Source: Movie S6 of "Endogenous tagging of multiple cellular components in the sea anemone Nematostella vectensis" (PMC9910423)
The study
The authors use CRISPR/Cas9 with short-homology PCR donors to insert fluorescent tags into the sea anemone's own genes, so that proteins of several cell structures can be watched in living embryos and polyps.

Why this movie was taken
It is part of the description of the tagged lines. It shows live imaging of an 8-cell stage embryo carrying eGFP fused to the N-terminus of Rab11a, a protein chosen as a marker of cellular trafficking, at its endogenous locus. (The main text calls the tag mNG; the caption and the label in the frames say eGFP.) Single panel: eGFP::Rab11a signal in white on black. The coloured lines are manual tracks of selected signals, added by the authors; no meaning is given for the different colours. The printed clock runs from 0.00 to 42.24 s over 45 frames, about 0.96 s apart. Scale bar 5 µm. The exact imaging plane or projection is not stated in the text available.

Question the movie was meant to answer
How is endogenously tagged Rab11a distributed in the early embryo, and does that distribution change over tens of seconds?

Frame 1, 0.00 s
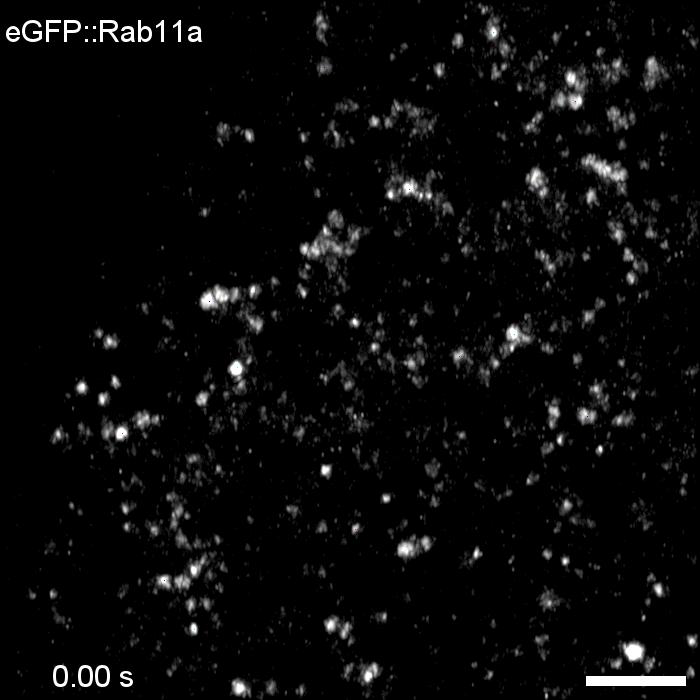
This blastomere of an 8-cell *Nematostella* embryo carries Rab11a in many separate membrane compartments. Rab11a is a small GTPase that, in other animal cells, cycles between a soluble GDP-bound form and a GTP-bound form anchored to recycling endosomes by a C-terminal lipid, which an N-terminal eGFP leaves free. There it recruits effectors that link carriers to myosin V and microtubule motors, returning internalised membrane and cargo to the surface. Cleaving embryos need much new plasma membrane, and Rab11 supports furrow growth in several species. Because the tag sits at the endogenous locus, the signal should follow native Rab11a levels better than overexpression would.

At this moment the compartments range from faint specks near the resolution limit to bright bodies about 1 µm across, and some gather into clusters or short rows of 2–3 µm. The large ones are probably endosomes or groups of vesicles too close to resolve, the specks small carriers, though some may be noise. Cytoplasm between them looks nearly empty of Rab11a, perhaps partly through contrast settings; the rounded gaps may be yolk. Signal fades out toward one side, probably the cell's edge or where it curves out of focus. The coming 42 seconds test whether these compartments move, and whether the overall distribution holds.

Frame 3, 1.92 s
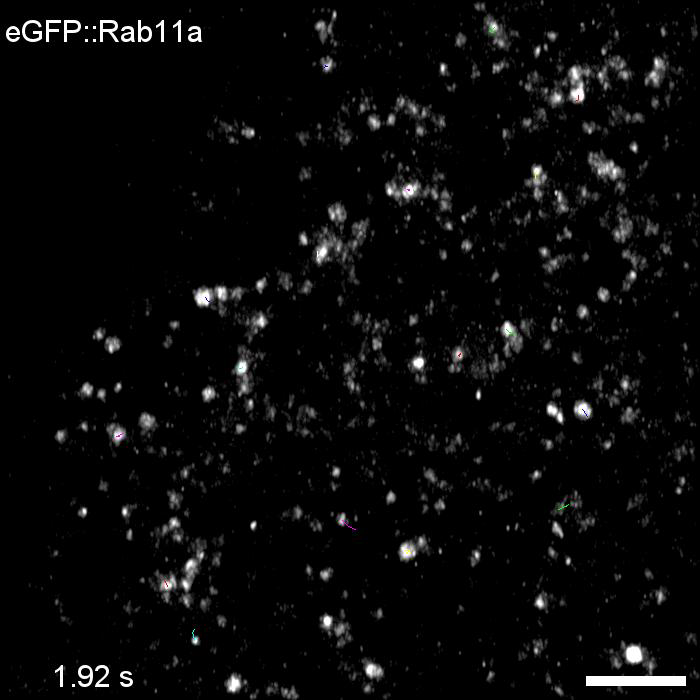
Rab11a compartments are already moving, each on its own course, while the overall pattern holds. Neighbouring large bodies shift only about 0.1–0.4 µm in 1.9 s and in different directions, which rules out drift of the whole cell as the main cause. The brightest body barely moves, perhaps tethered or crowded by yolk and cytoskeleton. Smaller carriers travel farther: one tracked speck covers about 0.8 µm over two steps in the same direction, roughly 0.4 µm/s. That pace would suit myosin V or slow microtubule transport, but two steps cannot exclude diffusion.

One clump of Rab11a membrane loosens into several distinct bodies, supporting the idea that such clumps are groups of vesicles rather than single endosomes. Elsewhere one bright spot vanishes within a second and a dim one brightens; movement through the focal plane is the simplest explanation, though fusion or a change in Rab11a load remains possible.

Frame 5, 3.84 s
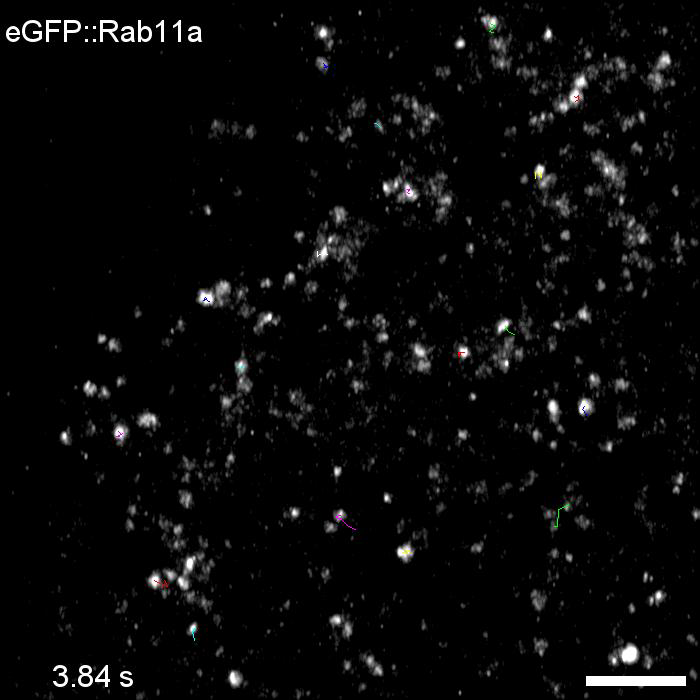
Most Rab11a compartments are jostling in place, while a few small carriers move in short bursts. Large bodies trace tight zigzags within a few tenths of a micrometre, as expected for organelles confined by cytoskeleton, yolk or tethers. The speck that had been covering about 0.4 µm/s now advances only about 0.2–0.3 µm and then stalls, weakening the case for sustained motor-driven travel. Another small carrier turns back toward its starting point, and a faint one turns and jumps about 0.9 µm in one step before pausing, if the track links the same object. Such run-and-pause behaviour could reflect brief motor engagement, but diffusion would also give reversals.

One compact bright endosome becomes ragged, then appears as two dimmer bodies side by side. This could be fission, or clustered vesicles separating or rotating into view. The rounded Rab11a-poor gaps persist, so local motion has not rearranged the cell's overall distribution.

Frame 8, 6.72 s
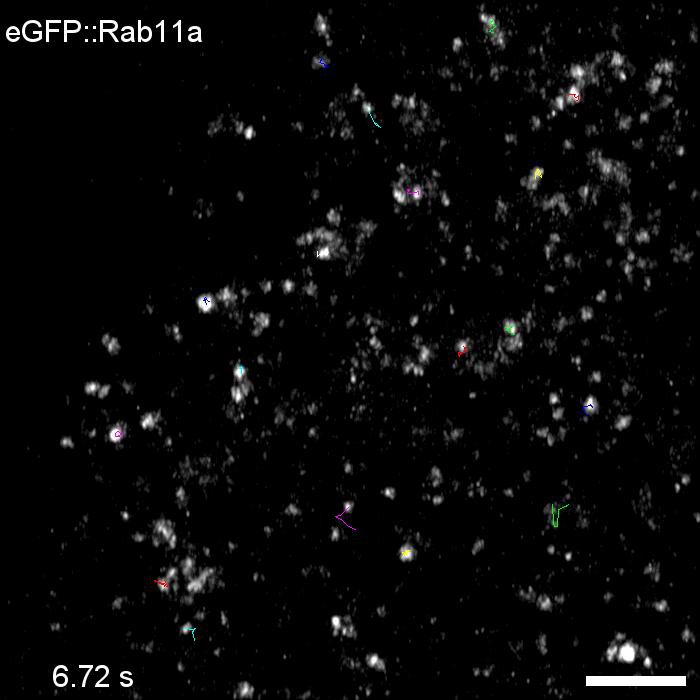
Small Rab11a carriers keep alternating short runs with pauses and turns, while the large endosomes stay confined and the cell's overall pattern holds. The carrier that was drawing the longest straight path turns sharply, covers roughly 0.7 µm along a new heading, then nearly stops. Another sits almost still for one step, then moves about 0.7 µm within a second before slowing. The faint carrier that jumped earlier runs back about 1 µm, nearly parallel to its outgoing path. That retracing would fit opposing motors, or motors switching filaments of mixed polarity, but neither microtubules nor actin are labelled. Diffusion between yolk bodies remains possible.

Clusters also keep changing partners. Beside one nearly stationary endosome, several bodies brighten and settle into a compact row, perhaps docking, though nothing shows that they fuse. An elongated endosome elsewhere resolves into two dimmer ones, again compatible with fission or rotation. Another small body stretches and then dims in place, most simply by leaving focus.

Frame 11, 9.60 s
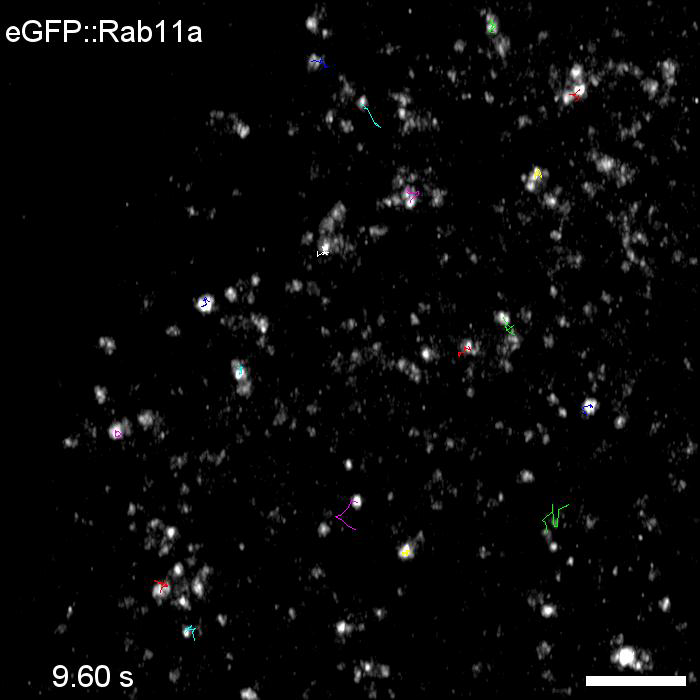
Rab11a membranes keep exchanging neighbours, and one larger endosome now breaks from its confinement. It had wobbled in place against a dimmer partner. After about 7.7 s it shifts roughly 0.6 µm over two seconds and leaves that partner behind, so the two were probably touching or tethered rather than one organelle. A motor pull or release of a tether could explain this, but so could a chance large step.

Two small carriers keep earlier headings. One resumes after its near-stop and adds about 0.5 µm; the other creeps about 0.4 µm farther along an almost straight path, now near 1.5 µm long. Such persistence modestly favours filament-guided transport, while the faint wanderer keeps changing course, as diffusion could also produce.

The row beside the nearly stationary bright endosome has dispersed, so my docking suggestion looks weak: chance proximity or brief contact fits better. Several other bright endosomes hardly move, and the cell-wide pattern persists.

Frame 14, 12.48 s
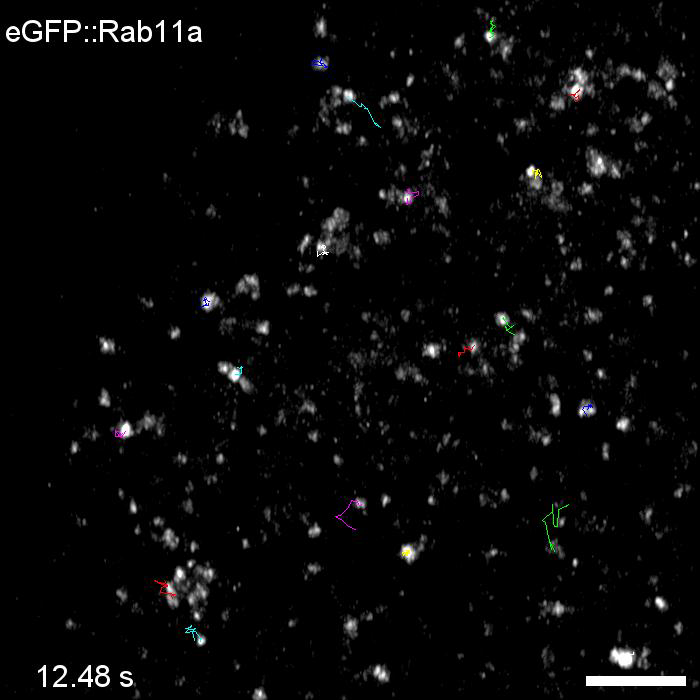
Rab11a carriers still move in steps separated by rests, and the endosome that broke away from its dimmer partner is now held at its new site, barely moving for three seconds. That weakens the idea of a sustained motor pull and fits a hop between local confinement sites, or release and recapture by a tether. The straightest-moving carrier creeps for two frames, then advances about 0.6 µm in the last second, ending roughly 2 µm from its start. The faint wanderer does the reverse, jumping about 0.9 µm in the first second, then halting. Another small carrier, until now confined, moves about 0.8 µm away from its starting area. Intermittent motor engagement would explain these runs, but chance diffusion through gaps remains possible.

Nearby, several Rab11a bodies gather into a loose, ring-like group about 2 µm across, perhaps around a yolk granule, which is not labelled. Elsewhere two touching bodies become a row of three. The cell-wide distribution still holds.

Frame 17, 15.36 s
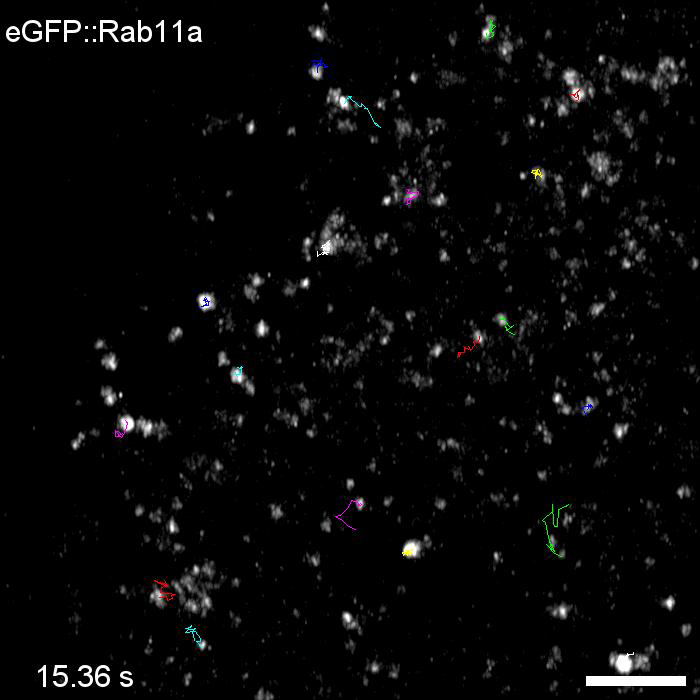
Rab11a carriers mostly pause in this interval, while their clusters keep loosening at the edges. The straightest-moving carrier stays within about 0.4 µm of where its last run ended, and the carrier that had been retreating from a sharp turn is nearly stationary. The faint wanderer adds only about 0.4 µm. One small carrier does the opposite, advancing about 0.6 µm roughly along its earlier heading. Such unsynchronised stop-and-go argues against bulk cytoplasmic flow, but still cannot separate intermittent motors from hindered diffusion.

In the row of three, one endosome gradually pulls about 0.4 µm away while the other two stay close, so contact between them is uneven or temporary. A body at the rim of the ring-like group likewise moves out by about 0.6 µm, and the ring blurs, weakening my idea that a yolk granule shaped it. Two confined endosomes dim almost in place, probably by leaving focus, although Rab11a loss is possible. The cell-wide distribution is unchanged.

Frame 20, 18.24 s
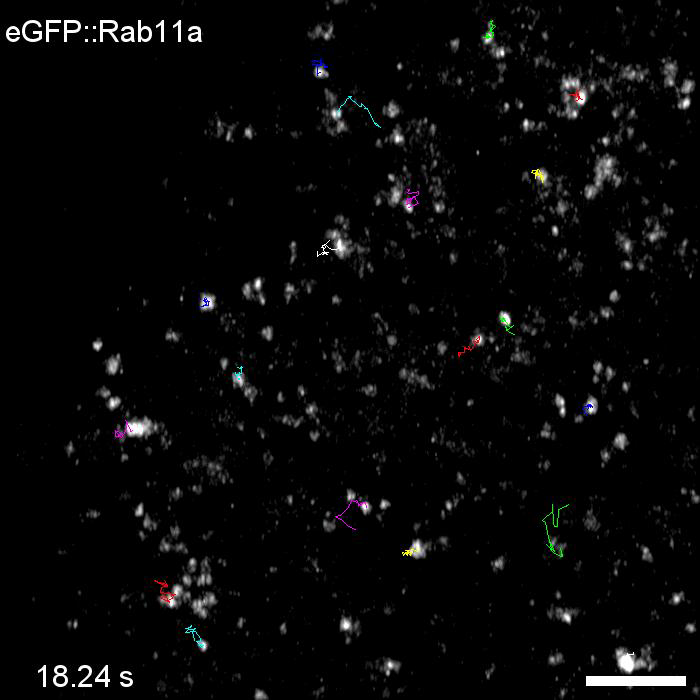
Turning and regrouping dominate over net transport in this interval. The carrier that had kept the straightest path now swings roughly a right angle and moves about 0.7 µm over three steps, so its straightness no longer stands out as evidence for travel along one filament. A switch to another filament or a deflection by yolk would both fit. Inside one loose cluster, a body that had been confined creeps about 0.6 µm in one direction, by 0.2–0.3 µm each second. That is a slow run rather than a hop, as a weak pull or a shift of the whole cluster could produce.

A bright endosome and its row of neighbours draw into one continuous body about 1.5 µm long. This could be fusion, but close packing below the resolution limit is as likely. The ring-like group briefly sharpens, then opens into separate clumps, so any shared scaffold holding it is loose. One nearly stationary endosome brightens step by step, by Rab11a recruitment, vesicle arrival or simply entering focus. The cell-wide distribution still holds.

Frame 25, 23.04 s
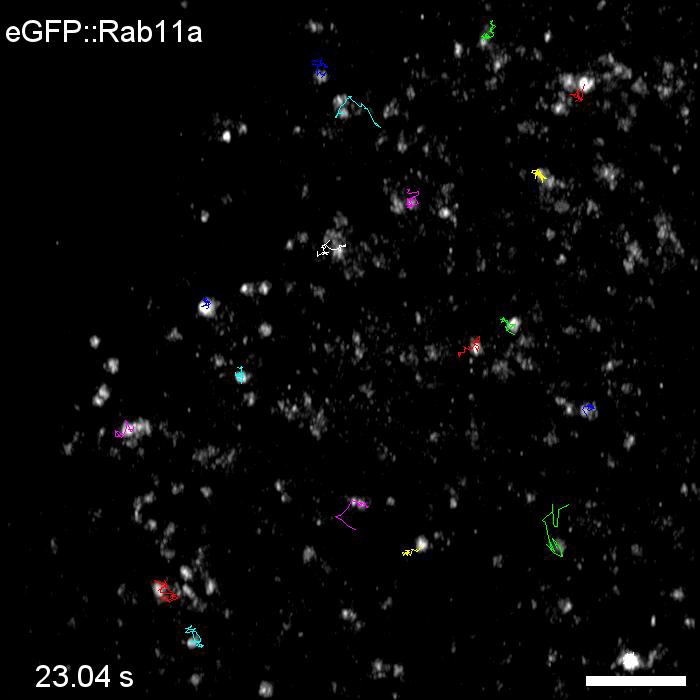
Rab11a endosomes now mostly wander back over ground they have already covered, which points to local wandering rather than delivery in one direction. Two neighbouring endosomes in the cell interior each retreat about 0.5 µm toward earlier parts of their paths, and the faint wanderer doubles back along its last run and then partly returns. The carrier that had turned a right angle also stalls, staying within about 0.4 µm. Elastic tethers or a cytoskeletal cage would produce such returns; so would opposing motors or simple hindered diffusion.

The continuous body formed from the row of neighbours stays bright for about three seconds, splitting only briefly, and then separates in the last two seconds into two uneven lobes that dim. Fusion now looks less likely than close packing, because a fused endosome should not come apart along the same line. In another cluster, a body that had hardly moved for several seconds shifts about 0.5 µm in the last step while staying with its neighbours, probably a rearrangement inside the group. The cell-wide Rab11a distribution is unchanged, although its individual members keep shuffling.

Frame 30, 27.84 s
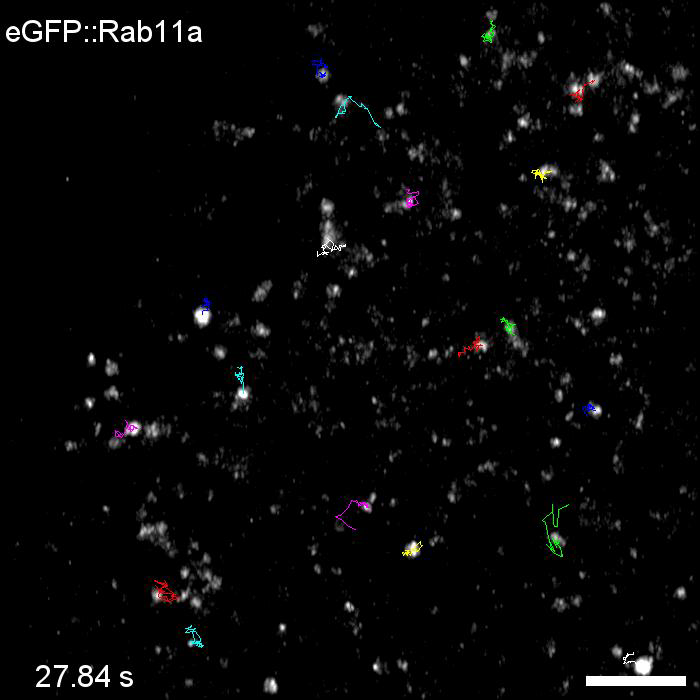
A previously confined Rab11a endosome now leaves its site in a slow, steady run, creeping about 1 µm in one direction over roughly four seconds. At around 0.2 µm/s, spread over several steps rather than one hop, this could reflect a pull by a motor or a moving filament, though a chance run of diffusive steps remains possible. The run carries it up to a dimmer neighbour about 1 µm away, and from about 27 s the two can no longer be told apart. Contact, overlap or fusion would all look like this. A brighter endosome a few micrometres away shifts about 0.5 µm roughly the same way, mostly in the last second, but other neighbours do not follow, so any shared flow would have to be local.

The brightest Rab11a body also moves, by about 0.7 µm within three seconds, then holds, so its large size does not fix it in place. Elsewhere one endosome retreats along its old path and the faint wanderer moves only about 0.4 µm. A loose cluster ends drawn into a column about 2 µm long, probably by rearrangement of its vesicles. The cell-wide distribution persists.

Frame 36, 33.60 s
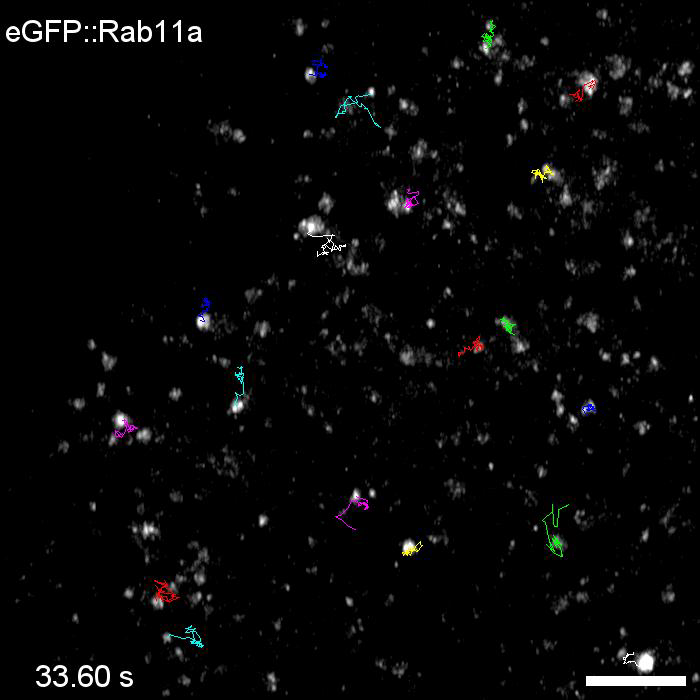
Several Rab11a carriers switch from local wandering to short runs, mostly in the last three seconds and in different directions, so bulk flow is again unlikely. The carrier that had turned a right angle and stalled now moves about 1.5 µm, back toward the side it came from but along a different line. Another, which had stayed near one place since its move of about 0.8 µm around 12 s, travels about 1 µm over roughly two seconds. At around 0.5 µm/s these runs would suit brief motor engagement, though chance steps remain possible. The endosome from the slow run holds, then turns and adds about 0.6 µm, while the faint wanderer stays almost trapped.

The 2 µm column of Rab11a membrane disperses into a diffuse cloud, and a bright compact body then appears at its edge. The track jumps about 1 µm to reach this body in one step, so it may be a different endosome entering focus, or vesicles packing together, rather than one organelle moving. The cell-wide distribution still holds.

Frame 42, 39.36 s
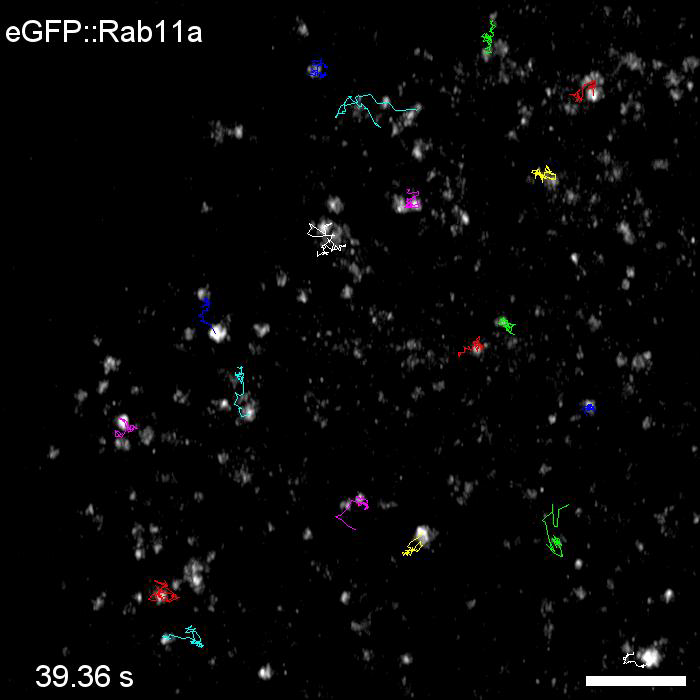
Directed movement gets its best support so far, from two carriers. The Rab11a carrier that had turned a right angle keeps the heading of its latest run for three more seconds, adding about 1.5 µm in even steps near 0.55 µm. Its track then jumps about 1 µm in one step onto a small Rab11a group that was already there, so this last step is probably a change of object. A second carrier moves about 1.7 µm in two seconds, passing a large endosome to stop beside a site that endosome once held. Its speed, nearly 1 µm/s, suits microtubule motors: influenza cargo riding Rab11 endosomes in kidney cells mostly runs at 0.75–2 µm/s along microtubules (PMC3120830). Here no filament is labelled, and two steps are few.

Larger endosomes also relocate. One bright body creeps about 1 µm over several steps, while the endosome being passed hops about 0.5 µm in the last second, against the carrier's heading, so even a local flow would not move both. Many others stay in place.

The compact body at the edge of the dispersed column loosens within about two seconds, favouring temporary packing or focus over fusion. The brightest body turns irregular, so it may be a vesicle cluster. The cell-wide distribution holds.

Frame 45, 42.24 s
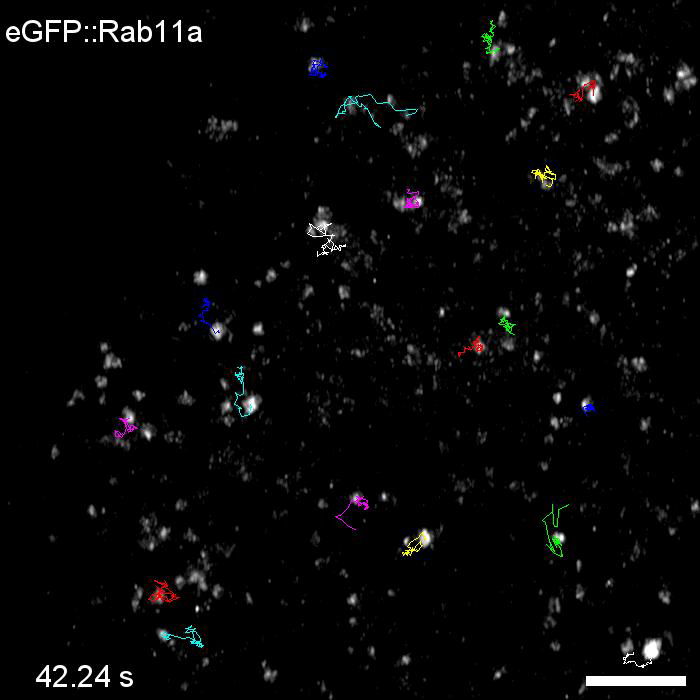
Local wandering takes over again in the last three seconds, and no Rab11a carrier sustains a long run. The track that had joined the loose Rab11a group turns back about 0.5 µm within it, and no delivery is visible. The carrier that passed the large endosome hops about 0.6 µm more in the first second, on a new heading, and then nearly stops, as brief motor release or capture by a tether would allow. The endosome it passed now shifts less than 0.2 µm. The brightest body becomes compact again as it shifts about 0.4 µm, so its irregular outline was temporary. A small carrier, held for many seconds, brightens in the last second, most simply by entering focus.

Over 42 s, then, this blastomere keeps a scattered Rab11a population whose broad arrangement holds while its members hop, pause and regroup. Its signal ends about 45% below the start, in a smooth decay that bleaching would explain without any release of Rab11a from membranes. Intermittent runs and pauses are known for Rab11-positive cargo in other cells (PMC3120830), but motors, filaments and surface fusion remain untested here.

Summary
Rab11a in this blastomere marks a scattered population of small carriers and larger endosomes or vesicle clusters. In other animal cells, Rab11 GTPases recruit motors and tethers that return internalised membrane to the surface. Most compartments here jostle within about 0.5 µm for seconds at a time, and motion is broken into hops, pauses and reversals. For six bright endosomes, mean squared displacement grows roughly in proportion to time, by about 0.02–0.07 µm² each second up to 15 s. Slow random wandering therefore explains them as well as a fixed cage would. Small carriers made runs of about 0.5–1 µm in the first 12.5 s, then mostly paused or turned back. From about 24 s some larger endosomes left their sites, one creeping about 1 µm in four seconds until it could not be told from a dimmer neighbour. The best evidence for directed transport came late: one carrier moved about 2 µm at 0.4 µm/s between 31.7 and 36.5 s, and another about 1.7 µm in two seconds near 38 s. Clusters loosened and regrouped throughout, with no clear fusion. The movie shows no surface delivery, and motors and filaments are unlabelled, so the mechanism is inferred.

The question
The movie answers this partly. Rab11a sits in discrete, unevenly scattered compartments, from faint specks to bodies about 1 µm across, many in clusters, with little signal between them (0.00 s). Over 42 s the broad territory holds: maps blurred to about 2 µm still correlate at 0.85 between first and last frames, although one patch with two compact clusters falls to about a fifth of its signal. Locally the distribution keeps changing, as the carriers at 36–39 s and the dispersing rows show. Total signal falls by about 45% in a smooth decay, which is best read as bleaching. Bright bodies become fewer, but the rest are as clustered as at the start. One field in an unstated plane cannot show Rab11a's distribution across the embryo or relative to membrane, nucleus or spindle.

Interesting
Two large endosomes about 4 µm apart stay near their sites until 15.36 s, then by 42.24 s have each moved about 1.5 µm in nearly the same direction. They may share a filament or a patch of moving cytoplasm. However, their second-by-second steps are no more alike than those of unrelated pairs, and random walks at the measured rate would give such a pair in a few percent of cases. Moderate confidence in the motion, low in a shared cause. Test by co-imaging microtubules, actin and yolk, and by depolymerising each filament.

At 37–39 s a carrier runs at nearly 1 µm/s past one of these endosomes while it hops the opposite way. Flow cannot move both, so one or both may be on a filament, perhaps a microtubule for the faster one. Moderate confidence in the crossing, low in the motor. Test with faster volumetric tracking and kinesin or dynein inhibition.

Long holds broken by short moves may mean that motors act as brakes. In HeLa cells, myosin Vb, which binds Rab11a, behaves as a dynamic tether that holds peripheral endosomes on actin (PMC2533098). If so here, blocking myosin V should lengthen runs and weaken holds, whereas a motor needed for the runs would shorten them. Low confidence. Test with acute myosin V inhibition and step statistics.

